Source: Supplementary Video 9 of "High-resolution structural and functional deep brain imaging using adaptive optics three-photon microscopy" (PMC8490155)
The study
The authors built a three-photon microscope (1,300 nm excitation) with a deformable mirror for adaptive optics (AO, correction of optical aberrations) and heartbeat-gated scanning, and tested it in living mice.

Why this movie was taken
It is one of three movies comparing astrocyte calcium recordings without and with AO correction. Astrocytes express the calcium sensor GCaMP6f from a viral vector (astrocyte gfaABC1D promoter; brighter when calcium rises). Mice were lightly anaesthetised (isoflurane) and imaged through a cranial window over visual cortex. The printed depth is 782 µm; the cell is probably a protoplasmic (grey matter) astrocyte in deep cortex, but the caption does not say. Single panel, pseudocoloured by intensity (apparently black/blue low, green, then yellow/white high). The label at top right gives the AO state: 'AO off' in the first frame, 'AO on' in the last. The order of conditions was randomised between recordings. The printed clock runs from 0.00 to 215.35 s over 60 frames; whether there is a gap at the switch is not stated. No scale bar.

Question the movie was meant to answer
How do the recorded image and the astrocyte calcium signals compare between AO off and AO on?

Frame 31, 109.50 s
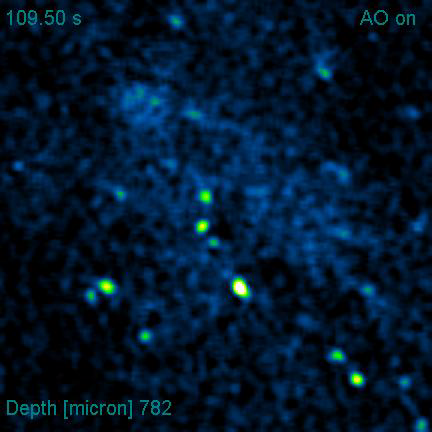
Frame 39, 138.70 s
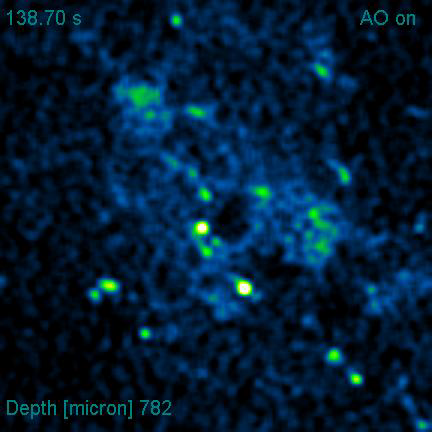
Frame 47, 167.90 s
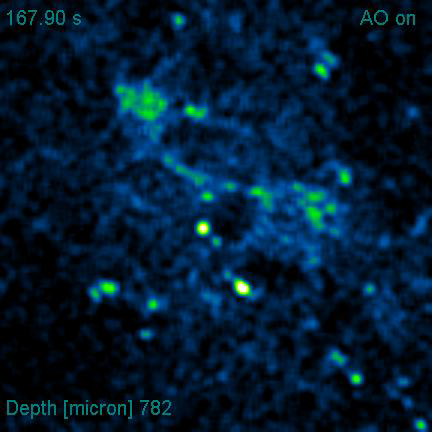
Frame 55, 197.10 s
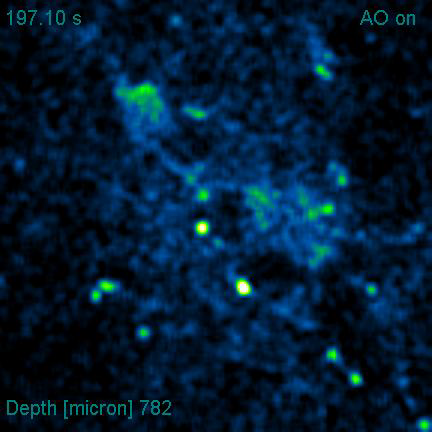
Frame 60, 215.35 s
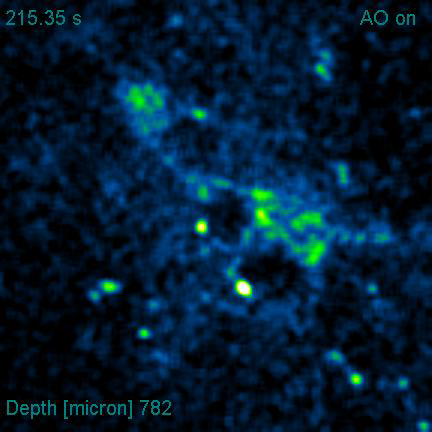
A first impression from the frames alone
The leading calcium site steps inward along the flank toward the presumed soma, then the final event opens at the junction and recruits outward. Seen: the lower outer flank leads at about 128 s and the upper outer flank follows at 135 s. At 164 s the upper flank and the streak linking it to the junction are active, and at 175 s the junction gives the brightest event. From 204 to 208 s the junction and upper flank brighten first, then the lower flank joins, and most of the flank is bright by 215 s. Inference: over about 47 s the focus of activity moves from distal processes toward the branch that reaches the presumed soma, much slower than an ordinary intracellular wave, and then reverses. Inward-directed astrocyte calcium integration has been described in other preparations. A stepwise relay between separate events, with the last site becoming the lead site, would be a less familiar form, and could reflect stores or IP3 primed by each preceding event. Four events are few, so chance ordering of independent domains remains a real alternative.

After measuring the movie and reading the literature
Astrocyte calcium hot spots flare in turn
In one recording of a deep astrocyte, neighbouring patches light up one after another from the outer edge to a branch point and then spread again, but with only four bouts the order cannot be told from chance and no response was detected at the likely cell body.

The tests that matter did not support an inward relay. Sliding each site's trace randomly in time equals or exceeds the inward trend in 12-14% of trials. Across the whole field, 11 of 21 successive event steps run inward (p 0.36; p 0.10 and 0.19 at other thresholds). None of three other movies shows a robust inward bias: 18 of 44 steps in Video 10 and 2 of 7 in Video 8. Video 7 gave 175 of 312 (p 0.002), but this falls to 75 of 154 (p 0.88) once its slow brightening is removed. That leaves no positive control, and four bouts in one cell give little power. The relay is therefore unproved rather than disproved.

The flares themselves are real. The lower outer flank rises at 128-131 s (11-12 noise units), the upper outer flank leads at about 164 s (9-11), and the junction flares at 175 s (17). A final bout from 200-204 s fills much of the flank by 215 s. Bright puncta are steady in the later bouts and vary by up to 15% in the first, so a gross focus or power change does not explain the flares.

The direction is weaker than described. The first two sites lie 16.2 and 12.4 µm from the junction, and activity first drifts slightly away from it. Only the jump to the junction is clearly inward. The last bout does not clearly open at the junction: a mid-flank site rises one frame earlier in small regions and in the blind detector. Each movie frame averages about 3.65 s, so finer order is lost. Neither the inner branch nor the rounded patch thought to be the soma passes threshold, and whether patch and flank are one cell is not established.

The likeliest reading is ordinary: local domains firing at their own times, sometimes with a neighbour. The nearest paper opened reports such spot-like domains in visual cortex astrocytes. Inward spread over seconds within events is also known, including events that fail before the soma. A three-dimensional event crossing the single image plane remains possible. Against the chance reading, all trends in this movie do lean inward, and neighbouring sites share bouts.

The source paper uses this movie to show that AO reveals more active domains. Its figure plots the Video 8 cell, and no order or direction is reported. What is left as new is a between-bout shift of the lead site in one flank, which longer volumetric recordings would have to test.

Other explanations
1. Partial centripetal integration that fails before the soma (about 15%). For: published, including distal events that fail to activate the soma; trends here point inward. Against: published delays are seconds within one event, not about 47 s across separate events; no above-threshold response in inner branch or soma patch; 0 of 3 other movies robust.
2. Primed relay, each event loading the next site (under 5%). For: upper flank, weakly raised at frames 38-41, leads at frame 46 and stays raised until the junction fires. Against: p 0.12-0.14 with four bouts, uncertain fourth lead. Store or IP3 priming was not measured.
3. One three-dimensional event crossing the focal plane at different points (about 15%). Not excluded; single-plane imaging is said to miss over 80% of the spatial information. Needs volumetric data.
4. Focus, drift or power artefact (under 5%). Puncta and background argue against it for bouts 2-4; puncta are up to 15% bright during bout 1, too small for a local rise of 11-12 noise units.
5. Flank is another astrocyte or an endfoot around the dark gaps. A thin branch joins it to the rounded patch in the mean image; identity is not shown, and 'inward' would lose its meaning.
Light-driven activation may contribute: the table lists 26 mW for the 782 µm row, and the paper warns about laser power and astrocyte physiology. That bears on activity, not order.

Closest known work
PMC4632942 (passages opened): nearest. Visual cortex, awake; spontaneous spot-like domains and fixed hotspots within single astrocytes. Same: local asynchronous domains. Differs: awake, two-photon; no ordered relay in the passages read.
PMC11089000 (passages opened): hippocampus, awake; distal-to-soma spread over seconds, some events fail before the soma, much local activity does not propagate. Differs: within-event delays averaged over many events, not steps between separate events.
PMC11649242 (passages opened): anaesthetised somatosensory cortex; inward until the soma is recruited (over 23% of arbor active), then outward. Differs: sensory-evoked; outward spread follows soma activation, not detected here.
PMC10278990 (passages opened): locomotion-evoked distal-to-soma spread.
PMC9548438 (passages opened): volumetric imaging under isoflurane with a calcium-weighted centroid.
PMC11062919 (abstract only): subcellular inputs and network calcium.
Left as new: only the step of the lead site between separate bouts, in one flank of one cell, untested against chance with enough events.

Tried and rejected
Gross focus drift, lateral drift or laser change as the cause. A soma or inner-branch response: none above 4 noise units. Inward bias in this movie at three thresholds: none significant. Repeat in SV8 and SV10: absent. SV7 as a positive control: withdrawn, its bias is removed by detrending. Junction as sole opener of bout 4: not secure. A first cross-movie test returned nothing and was rerun. AO-off half: too little signal to test order. Not possible here: faster or volumetric imaging, onset order over many bouts, cell identity, any test of stores or IP3.

